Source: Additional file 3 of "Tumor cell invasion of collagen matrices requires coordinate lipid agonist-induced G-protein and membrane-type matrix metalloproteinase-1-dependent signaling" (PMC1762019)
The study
The authors study how human tumour cell lines move on flat surfaces and through three-dimensional type I collagen gels, and test what the lipids LPA (lysophosphatidic acid) and S1P (sphingosine 1-phosphate), their signalling partners and matrix metalloproteinases (MMPs) do in each setting.

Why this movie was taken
It is one of the flat-surface (2D) recordings, to be compared with cells treated with the MMP inhibitor GM6001 and with cells embedded in collagen gels. HT1080 human fibrosarcoma cells stably expressing nuclear-localised GFP were seeded on plastic coated with 50 µg/ml type I collagen and treated with 1 µM LPA, without GM6001. Green is nuclear GFP, used to track single cells; the grey image appears to be phase contrast. Many cells show no green; the paper mentions a 1:1 mix with non-fluorescent HT1080 cells only for the 3D gels, so whether it was done here is unsure. Single panel, 24 h in total, 96 frames, about 15 min apart according to the related figure. No clock or scale bar is visible in the frames shown.

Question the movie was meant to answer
How do HT1080 cells move on a flat collagen-coated surface in the presence of LPA, and how far and how fast do individual nuclei travel?

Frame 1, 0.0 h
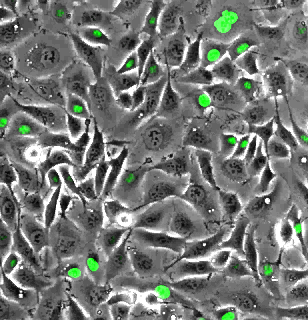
These HT1080 fibrosarcoma cells are mesenchymal-type tumour cells that crawl by pushing out actin-rich lamellipodia, gripping the collagen coat through integrins (mainly α2β1 for collagen I in other work) and pulling the rear forward with actomyosin. LPA acts on G-protein-coupled receptors, and in other cells it drives Rac-dependent protrusion through Gi and Rho/ROCK contraction through G12/13. On a thin coating no matrix blocks the way, so this recording tests LPA-stimulated crawling without a barrier and gives a baseline for asking whether MMP activity matters. The GFP-marked nuclei serve as tracers of single-cell paths.

The population is already attached, spread and nearly confluent, so neighbours will probably constrain each path as much as adhesion does. Many cells are narrow spindles with tapered, tail-like processes, a polarised shape consistent with migration, while others lie broad and flat with large nuclei and prominent nucleoli. A few rounded, phase-bright cells have loosened their attachment, either for mitosis or because they are dying. Only a minority of nuclei carry GFP, at very uneven levels, which could reflect mixing or variable expression. One large, spread cell has a clustered, lobed GFP signal, suggesting a multinucleate or misshapen nucleus. Speed and direction cannot be judged yet.

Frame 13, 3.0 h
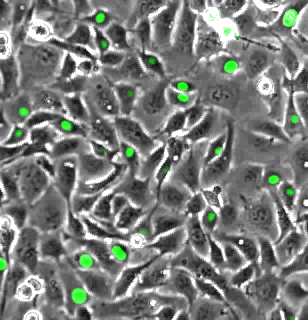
Proliferation and migration are running side by side in this crowded layer. One GFP-marked cell rounds up by 2 h, holds two nuclei by 2.5 h, and now sits as two adjacent daughters that are flattening again. The cell with the lobed nucleus stays spread until 2 h, rounds by 2.5 h while still tethered by one long thin process, and is now two touching phase-bright bodies that both carry GFP, lying roughly in line with that process. Its nuclear abnormality therefore probably did not block division, and the process is probably a retraction fibre still anchored to the collagen. An unmarked cell stays round for over an hour, then becomes a pair. Mitosis therefore explains at least some of the rounding, as cells dismantle adhesions and stiffen their cortex.

Motility is very uneven. One bright nucleus travels about five of its own lengths in 3 h, while others move only one or two, and some large, flat cells stay put as narrow spindles rearrange between them. Broad adhesion probably slows the flat cells. Crowding evidently does not stop movement, but LPA's contribution cannot be judged without an untreated control.

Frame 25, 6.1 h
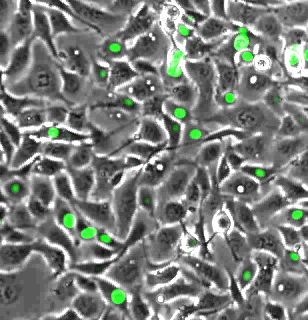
Fast crawling, cell division and slow displacement of spread cells continue together, which keeps rearranging neighbours. The most informative tracer moves through the crowded sheet for about seven nuclear lengths in 3 h. Its nucleus is drawn out between neighbours at 3.5 h, pauses around 4–4.5 h, then runs on to settle beside a larger GFP-marked nucleus. This stop-and-go path suggests that its front must find space as neighbours shift, probably by Rac-driven protrusion with actomyosin pulling the nucleus through.

A second GFP cell rounds by 4 h, has two nuclei by 4.5 h, and its daughters are several nuclear lengths apart by 6.1 h. The earlier daughters separate far less, so re-adhesion and repolarisation after division vary between cells.

The lobed-nucleus cell gives the most dramatic separation. Between 3.0 and 3.3 h one product shifts about four nuclear lengths to where the retained process had ended, with a thread stretched back toward the other product, which leaves the field. In other cells, daughters respread along retraction fibres to refill their mother's footprint (PMC7614879), so this process probably guided the move. The daughter then stays round to 6.1 h, far longer than the other GFP daughters, so slow re-adhesion or stress is likely.

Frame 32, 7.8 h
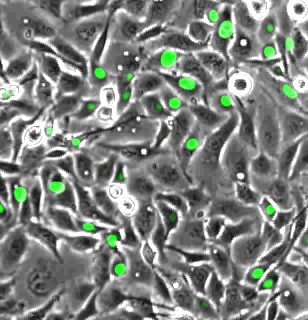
Many cells pass through mitosis in this interval, so division is now reshuffling the layer alongside crawling. A large GFP-marked nucleus beside the big flat cell becomes two smaller ones between 6.6 and 7.1 h. The daughters then move off together, ending about two nuclear lengths apart, so motility resumes soon after division. Another GFP cell rounds by 6.6 h and shows two nuclei by 7.3 h. Several unmarked cells go from round to paired within 15–45 min. The clustering could reflect partial synchrony after seeding or LPA's known mitogenic action; without a control, neither can be tested.

Two phase-bright GFP cells present at 6.1 h end as spread cells with intact nuclei, the elongated one after splitting in two by 6.6 h. The other is probably the long-rounded daughter of the lobed-nucleus cell, which flattens around 7 h with an elongated nucleus. Delayed respreading after division therefore fits its 3–4 h of rounding better than death.

Two neighbouring tracers travel about three nuclear lengths the same way, then part as other cells come between them, while a third close by moves only about one. Contacts here therefore look transient.

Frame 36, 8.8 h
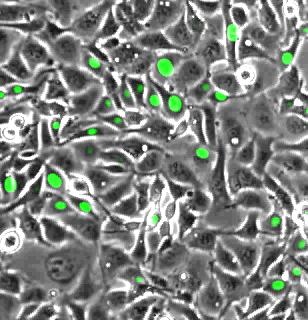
Crawling and cell division continue together, and neighbouring cells differ in both direction and timing. Three adjacent GFP tracers show this: two shift the same way by about three to four nuclear lengths in an hour, keeping their spacing, while the third goes about five lengths on a diverging path into a knot of narrow, phase-bright cells. Local shared movement probably comes from space opening between neighbours, since a uniform LPA bath gives no evident directional cue. A spindle cell barely advances until 8.6 h, then its elongated nucleus jumps about two lengths by 8.8 h, again stop-and-go, perhaps as tension on its rear is released.

Respreading varies after division. One round cell is a pair by 8.1 h, and by 8.8 h probably one daughter is flat and the other still round. A GFP pair on the opposite side flattens by 8.3 h. Another cell rounds up within the last 15 min. The bright knot may be loosely attached post-mitotic cells or cells squeezed upward by crowding; the frames do not settle which.

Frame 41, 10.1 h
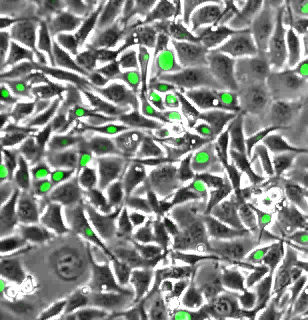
Division and crawling remain coupled, with the fastest movement now coming from elongated cells. One GFP spindle tracer travels about seven nuclear lengths in 75 min, roughly doubling its pace after 9.6 h as it slips along the border of the giant flat cell, its long tail trailing behind. That cell stays put, so its edge probably acts as a track or guide, while front protrusion and actomyosin retraction supply the motion.

A large GFP cell among the central tracers rounds by 9.3 h and becomes two bright daughters by 9.6 h, still poorly spread at 10.1 h. A large nucleus in the three-cell group opposite probably divides in the same interval, while a neighbour rounds transiently and shifts away.

The bright knot noted at 8.8 h has largely flattened, and its GFP cell crawls out about five nuclear lengths with a broader nucleus. That argues against death and fits either respreading or relief from crowding. A different bright, irregular cluster stays unspread throughout, so death is possible there.

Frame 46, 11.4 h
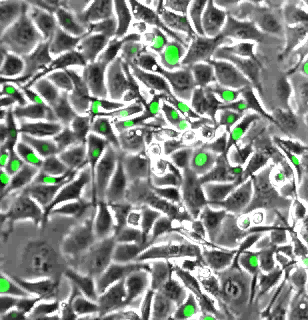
Polarised crawling persists here without a visible guide. The GFP spindle that ran along the giant flat cell leaves that border and continues the same way for about seven nuclear lengths in 75 min, its tail behind it. A stable front–rear axis, probably Rac-led protrusion opposed by Rho/ROCK contraction, fits better than my suggestion that the cell edge acted as a track. The giant cell, nearly still until now, starts to crawl too: its nucleus drifts steadily by almost one diameter away from neighbours that close in behind it.

Among the central tracers, one cell rounds the flank of a broad GFP cell and moves off about five nuclear lengths, while that neighbour hardly shifts.

Mitosis continues: two unmarked cells are round by 10.9 h and paired by 11.1 h. A GFP cell rounds by 11.1 h and is a phase-bright pair by 11.4 h with much weaker signal, probably because nuclear envelope breakdown dispersed the GFP. One bright GFP-containing cluster opposite still does not spread, so death remains possible.

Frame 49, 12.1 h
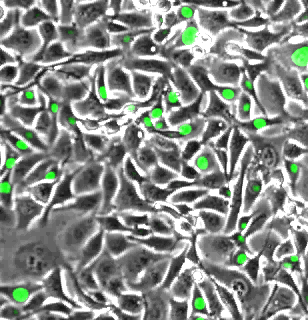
Division and adhesion recovery dominate this interval. The GFP pair that was round and dim at 11.4 h respreads one daughter ahead of the other: the first is flat by 11.9 h, and by 12.1 h two compact GFP nuclei lie in dark, spread cells. The signal's return supports my view that mitosis had dispersed the GFP, which the rebuilt nuclei re-import. Among the central tracers, one very dim nucleus fades by 11.6 h, but a trace is visible again by 11.9 h in an elongated cell that never rounds, so its fading cannot be read as mitosis. An unmarked cell beside the large GFP nucleus goes from round to paired in the last 15 min. Several bright, unmarked cells flatten by 11.9 h, so most of this rounding is reversible.

Migration continues without a shared direction. One spindle advances about four nuclear lengths, trailing its tail, while another swings its long axis through roughly a right angle with little net travel. Polarity can therefore be reset within 45 min, perhaps when neighbours block the front.

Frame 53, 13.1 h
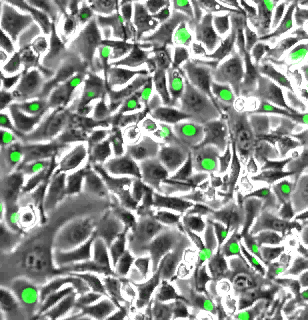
Mitosis and crawling again overlap, and the GFP-marked cells show how unevenly they divide and move. In the group opposite the giant flat cell, a dim GFP cell rounds by 12.6 h and probably yields the phase-bright pair seen at 12.9 h. Nearby, another marked cell dims by 12.4 h, probably becoming the round cell seen from 12.6 h and the pair at 13.1 h. Its near-absent signal again fits GFP dispersal when the nuclear envelope breaks down. One unmarked pair has largely respread by 12.9 h, about 15 min after appearing, so some daughters rebuild adhesions quickly.

A spindle tracer advances about four nuclear lengths at a fairly even pace, unlike the earlier stop-and-go paths, suggesting sustained protrusion along an open route. Another covers a similar distance past a dividing neighbour, while two broad GFP cells barely move. The giant cell's drift has almost stopped. Among the central tracers, marked cells turn phase-bright again, but crowding prevents telling re-rounded daughters from newly dividing or dying cells.

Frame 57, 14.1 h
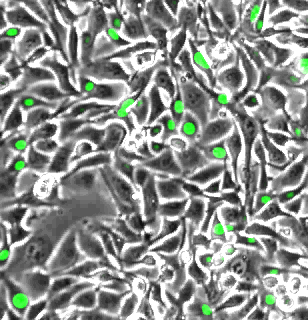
Migration continues mostly as short, blocked advances, with one clear run. A small elongated GFP nucleus speeds up until 13.9 h, slipping between neighbours to reach two brighter tracers. Those two have converged and stay in contact for about 45 min, so contact here lasts without locking cells together permanently. A dimmer spindle behind it stretches out a long process while its nucleus barely moves, suggesting that protrusion can outpace the actomyosin pull on the nucleus. Beside the giant cell, a marked nucleus travels about four lengths along its margin, consistent with an open edge offering an easy route.

The central phase-bright tracers now look mostly reversible: one regains a compact GFP nucleus by 13.4 h, and two dim nuclei lie in dark, spreading cells by 14.1 h, favouring division over death. Next to them, a round unmarked cell becomes a pair by 13.6 h. In the opposite group, a GFP cell rounds by 13.6 h, its signal pales and breaks up by 13.9 h, and it is probably dividing.

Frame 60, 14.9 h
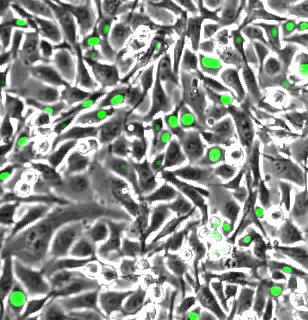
Contacts between crawling cells break here, and one polarised cell makes a sustained run. The small GFP tracer that had reached the two brighter ones leaves them and travels about seven of its own lengths in 45 min. Its cell draws out into a narrow spindle with a long thin tail, so the front probably advances faster than rear adhesions release. The two bright tracers stay together until 14.4 h, then separate by about two nuclear lengths and lie in parallel spindles with a third, which suggests no durable junction held them.

Division continues alongside. One unmarked cell beside this group is a pair by 14.7 h; another is paired by 14.4 h and still round at 14.9 h. In the opposite group, a broad GFP cell rounds by 14.4 h, pales, and probably splits by 14.9 h. A nearby cluster of round cells has mostly cleared, consistent with respreading, though not every cell can be followed.

The giant cell's broad flat extension narrows to a tapered arm, probably by retraction as neighbours press in.

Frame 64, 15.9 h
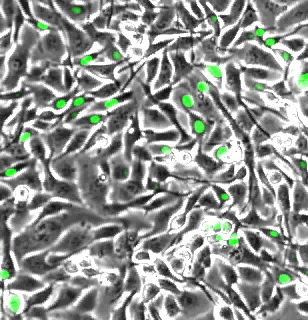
Cells move past and around one another here without a shared direction, and the whole layer is slowing: nuclei now shift a median of about a third of a nuclear length per 15 min, against about 0.6 in the first six hours. Crowding is the likeliest brake, since the fixed field keeps gaining marked nuclei, but fading LPA activity could contribute. Around the GFP-containing bright cluster, one small tracer slips out by about two nuclear lengths between 15.4 and 15.7 h, then slows. A second tracer travels about four lengths to its edge, and a third moves away. LPA supplied evenly across the layer sets no common heading; local space probably does. Opposite the giant cell, two neighbouring tracers advance three to four lengths yet stay close. The two bright central tracers pivot from side by side to front and back, then part slightly, again suggesting weak contacts.

Several unmarked cells divide: one is paired by 15.2 h and its daughters stretch out over the next half hour, while in the older pair near the giant cell probably only one daughter remains round by 15.7 h. A large GFP cell below the giant cell contracts and turns phase-bright at its margin. Its signal stays nuclear, so this could be pre-mitotic rounding or simple retraction.

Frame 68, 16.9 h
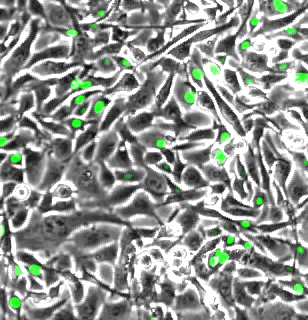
Several GFP cells that looked rounded are back on the substrate, while division and crawling keep reshuffling the layer. The bright GFP-containing cluster opposite the giant cell loosens from 16.2 h and by 16.9 h has mostly become flat, darker cells with compact nuclei. I had suggested possible death there; recovery after division or relief from crowding now fits better for most of it.

The large GFP cell below the giant cell was indeed rounding for mitosis: it holds two signals by 16.2 h, and its daughters have moved well apart by 16.9 h. A neighbouring tracer meanwhile advances about three nuclear lengths. An unmarked cell goes from round to paired between 16.4 and 16.7 h.

One bright tracer slides past its partner to touch a third cell, while a larger one advances about two lengths and then stalls against a rounded GFP cell, so neighbours still limit travel. The broad GFP cell with the large, kidney-shaped nucleus turns phase-bright at 16.2 h, and its signal pales as it contracts without dividing, possibly in mitosis. One unmarked cell beside the giant cell stays round throughout; it is a daughter of the pair that formed by 14.1 h, so failed or delayed respreading, or death, fits better than mitotic arrest.

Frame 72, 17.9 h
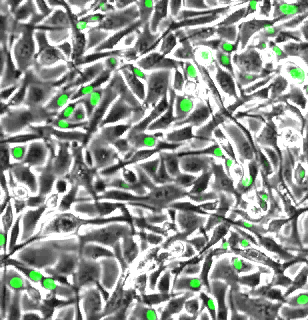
The giant flat cell abruptly gives up its ground. Its margin changes little until 17.7 h, then by 17.9 h the cell has pulled into a thick, bright-edged spindle with long processes on both sides, while other flat cells occupy the ground beside it. Actomyosin contraction with loss of adhesions along both flanks would explain so abrupt a change. Because the cell shortens around its nucleus without advancing, this could be the start of rounding for mitosis; its nucleoli are still visible, so mitosis itself is not yet evident.

A rounded GFP cell among the central tracers becomes two pale signals by 17.2 h. By 17.9 h three compact nuclei lie in this group, one in a spindle with a long process, although daughters and neighbouring tracer cannot be matched securely. From the GFP cluster opposite, two touching nuclei separate after 17.2 h and travel about three to four lengths out.

The unmarked bright cluster near them largely elongates or flattens, so mass death there looks unlikely. Two large GFP cells are now clearly round: the kidney-nucleus cell that began contracting at 16.2 h, and another that was already phase-bright while partly out of the field.

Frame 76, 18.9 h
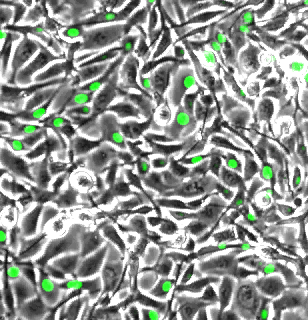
The giant flat cell is dividing. By 18.2 h it has drawn into a phase-bright oval, still tethered by thin processes at both ends; it is round at 18.4–18.7 h, and by 18.9 h two smaller bodies lie along the axis those processes marked. In other cells, retraction fibres help position and orient the spindle (PMC7614879), which would fit this axis. Even the slowest, broadest cell thus gives up its ground for mitosis. An unmarked granular cell nearby goes from flat to round between 18.4 and 18.7 h.

Crawling stays individual. Among the clustered tracers opposite, two nuclei touch at 18.2–18.4 h, then one jumps about two lengths away by 18.7 h, while two neighbours hardly move. Another tracer covers about three lengths.

Two GFP nuclei from the bright cluster now sit in dark, spread cells, supporting recovery. The two large rounded GFP cells remain round without visibly dividing, so mitotic delay or stress is possible.

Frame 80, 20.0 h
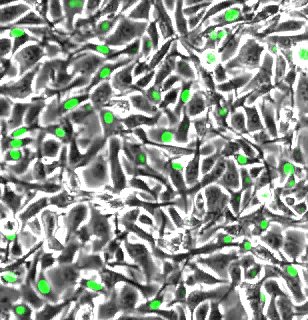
The giant cell's division is complete, and its two daughters respread at different rates. One elongates along the thin process left on its side by 19.2 h and becomes a long spindle. The other stays compact until 19.5 h, then flattens into a tapered cell. The retained process probably kept adhesions, giving the first daughter a ready path for protrusion. The granular cell nearby probably divides too: its round body becomes two irregular ones by 19.5 h, and at least one is elongating by 20.0 h.

Crawling also changes cell spacing. Three GFP tracers close up into a tight row, although each travels only a short way. Two marked nuclei in the opposite group approach until their signals overlap by 19.7 h, perhaps as cells overlap; fusion cannot be inferred.

The two large GFP cells are still round after more than two hours, and one of them has been phase-bright for nearly four, longer than most divisions followed here. Their patchy signal makes mitotic delay or stress more likely than simple detachment, and death remains possible.

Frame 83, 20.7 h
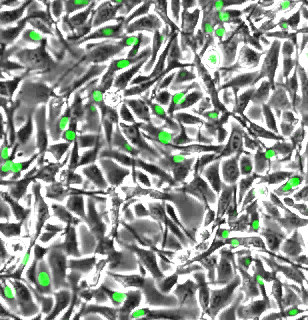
Crawling cells mainly exchange neighbours here, by sliding past or over one another rather than moving as a sheet. The tight row of three GFP tracers shifts about one to two nuclear lengths together, but first one pair of signals overlaps, then one nucleus draws apart and a different pair overlaps by 20.7 h. In the opposite group, a single lobed signal resolves into two nuclei between 20.2 and 20.5 h. Sliding of overlapped cells or late separation of daughters could explain this, and fusion looks less likely.

Elsewhere, two spindles advance about two lengths the same way, another tracer covers two to three past its neighbours, and a broad central cell stays put. A large GFP nucleus turns its long axis and closes on a neighbour, so polarity is still being reset.

One long-rounded GFP cell remains round without dividing, strengthening the case for mitotic arrest or stress; the other leaves the field. A granular, unmarked cell near the central tracers compacts into a sphere, perhaps before mitosis or dying.

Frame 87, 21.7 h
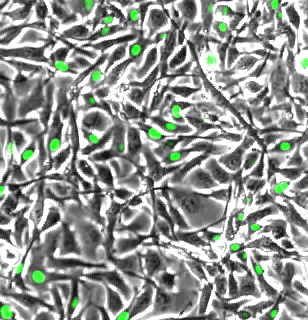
Cells keep crossing one another's paths, so contact redirects or slows them without holding them. Of two neighbouring GFP tracers, one meets and overlaps the other by 21.0 h; they then pass and part, ending about three to four nuclear lengths apart. The tight row of three opens too, as one nucleus moves out. One marked nucleus barely advances until 21.0 h, then covers about three lengths by 21.7 h. A long unmarked spindle stretches diagonally over its neighbours, probably because protrusion at its front outpaces release of its tail. Beside the GFP group opposite, an unmarked cell with a large nucleus is now broad and flat, so very spread cells still coexist with crowded spindles.

The granular sphere near the central tracers broadens into an irregular body by 21.5 h and loosens by 21.7 h, but no two clear daughters appear, so division and blebbing of a dying cell both remain possible. A GFP signal fades beside a phase-bright cell, then returns as one compact nucleus; overlap by that cell's halo explains this without mitosis.

One large GFP cell stays round throughout, so arrest remains likely. Its counterpart is back at the edge of the field, still round.

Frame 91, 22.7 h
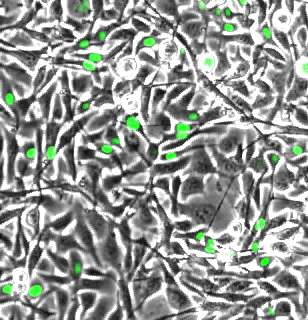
Several cells detach and round up almost together here, so division probably still competes with crawling nearly a day into the recording. Near the central tracers, an unmarked cell contracts at 22.0 h and is a sphere with dark, condensed-looking contents by 22.5 h. Two more are round by 22.5–22.7 h. None has split, so mitotic entry is likely but unproven. The granular cell that had loosened by 21.7 h is bright and irregular again and has not spread, which makes death more plausible, though division is not excluded. Beside the large GFP nucleus opposite, one bright body becomes a clear pair by 22.5 h. They may be daughters, but a second bright body already lay against it, so two neighbours are possible.

Crawling continues to make and break contacts. One overlapped GFP signal resolves into two nuclei by 22.0 h, which move in opposite directions and end about four to five lengths apart, so they were passing cells or separating neighbours, not a fused cell. Two other tracers close from about three lengths to lie side by side, while a central pair stays in contact from 22.0 h.

The long-rounded GFP cell still does not divide, favouring arrest.

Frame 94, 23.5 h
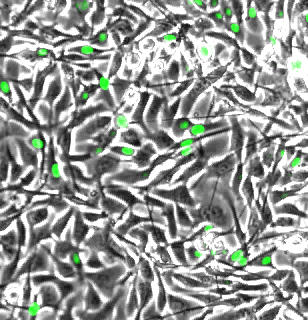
Mitosis now completes in cells that had been rounding together, while neighbouring tracers still part, cross and meet. Of the unmarked spheres near the central tracers, one is round at 23.0 h and two bright bodies by 23.2 h, supporting the mitotic entry I inferred. A second becomes irregular and probably divides too. The large central GFP nucleus keeps a strong signal until 23.2 h, then looks paler and mottled in a round, compact cell by 23.5 h. This is probably nuclear envelope breakdown releasing GFP, although a bright phase halo could contribute.

Crawling stays individual. One of two touching tracers swings its nucleus through a steep angle by 23.0 h, then moves away until they lie about three lengths apart, so reorientation precedes departure. A bright tracer passes a dimmer one and they exchange sides, whereas two others converge into contact. Beside the GFP group opposite, unmarked spindles have lined up into a parallel bundle, so tightly packed elongated cells share an axis locally even though the layer has no common heading.

The long-rounded GFP cells still have not divided. In the one at the field's edge the signal is mottled by 23.5 h, consistent with prolonged arrest or with a nucleus starting to fragment, though its bright halo hides part of it.

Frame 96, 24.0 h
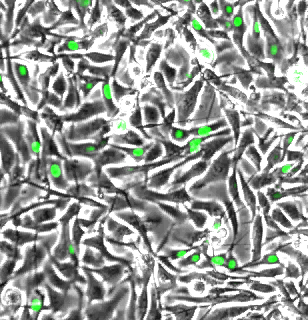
The layer ends the recording still dividing and crawling. The large central GFP cell rounds further: it is phase-bright by 24.0 h, and its mottled signal has narrowed to irregular streaks. This strengthens the case for mitosis, although no daughters are visible. An unmarked cell within the parallel bundle of spindles rounds up in the last 15 min, probably also entering mitosis. Most of the bright spheres near the central tracers have given way to spread cells, consistent with daughters rebuilding adhesions. Neither long-rounded GFP cell divides, but they now differ: one keeps a compact central signal, which suits arrest, while in the other the signal is broken into scattered pieces, which suits nuclear fragmentation and death as well as a prolonged mitosis.

Crawling also stays uneven. One tracer covers about one and a half nuclear lengths by 23.7 h, then slows. The overlapped pair in the GFP group opposite separates into a loose row, while two central tracers come to overlap, again suggesting passing contacts. LPA-treated HT1080 cells thus sustain intermittent, individual migration in a crowded layer for 24 h; whether it needs LPA or MMPs requires the comparison recordings.

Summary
HT1080 cells crawl on collagen as individuals, probably by pairing protrusion at the front with actomyosin retraction of the rear and nucleus. The layer is already crowded at 0 h, so paths are intermittent. Nuclei wait, squeeze between neighbours, then jump (3.5–6.1 h, 8.6–8.8 h). Polarised spindles make longer runs (8.8–11.4 h, 14.1–14.9 h), while broad cells drift slowly. Tracers repeatedly meet, overlap and separate, without a shared heading, although spindles line up locally into a parallel bundle from about 22.5 h. The layer also slows: the median nuclear step falls from about 0.6 nuclear lengths per 15 min in the first six hours to about 0.3 after 16 h, as marked nuclei per field rise from about 25 to over 40. Crowding is the likeliest brake; in early fibroblast studies, speed fell as contacts increased (PMC4509518). LPA depletion is another possibility.

Division runs throughout, from the first clear GFP-marked pair at 2–2.5 h to new pairs near 23.2 h. Cells round up, nuclear GFP often pales, probably as the nuclear envelope breaks down, and daughters respread over roughly 15 min to more than three hours. Even the giant flat cell retracts by 17.9 h and divides by 18.9 h, and its daughters have elongated or flattened by 20.0 h. By 24 h the layer is still motile and dividing, with many spindles and few very broad cells. Several bright clusters that suggested death mostly recovered, but a few rounded cells never did.

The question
The movie answers this partly. The cells migrate individually and intermittently, with a wide spread in speed. Median net displacement of trackable nuclei is about two to four nuclear lengths in any 3 h window. Slow nuclei cover less than two; others travel five to seven in 3 h (0–6.1 h), and the fastest runs reach about seven of the cell's own lengths in 75 min (8.8–11.4 h) or 45 min (14.1–14.9 h).

Distances in micrometres are not available without a scale bar, and timing relies on the stated 15 min interval. Crossing paths, divisions and GFP loss prevent secure 24 h tracks. In the companion flat-surface recording with GM6001, nuclei take similar steps early (about 0.6 lengths) and late (about 0.35) and slow in the same way, so blocking MMPs causes no obvious loss of 2D speed. That rests on one field each. There is no untreated control, so LPA's contribution stays unknown.

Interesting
1. Two large GFP cells stay round and undivided to 24 h. One turns phase-bright at 16.2 h and keeps a compact signal; the other is bright at the field's edge from about 14.4 h, clearly round by 17.9 h, and its signal breaks into pieces by 24 h. This suggests mitotic arrest or slow death. I am confident of the prolonged rounding, but not of its cause. Histone and caspase reporters, with cyclin B staining, would separate these.

2. Two cells keep thin processes while rounding. The giant flat cell divides along their axis (18.2–18.9 h), and one daughter elongates along the process on its side (19.2 h). Earlier, a product of the lobed-nucleus cell shifts about four nuclear lengths to the end of such a process within 15 min (3.0–3.3 h). Retained adhesions may store orientation through mitosis, as reported in other cells (PMC7614879), and both cells may be polyploid. Division is fairly certain; the rest rests on two cells. Test with tubulin and membrane markers, laser cutting of the fibres, and DNA content.

3. Tracers overlap and then pass (20.0–22.7 h), and division continues although crawling has slowed by nearly half. Crowding may therefore restrain movement more than the cell cycle, with weak cell–cell adhesion allowing cells to slip past. I am moderately sure of passing, but crossing over or under is unresolved. Use confocal imaging with membrane labels, vary cadherin levels and density, and measure S-phase entry with and without LPA.

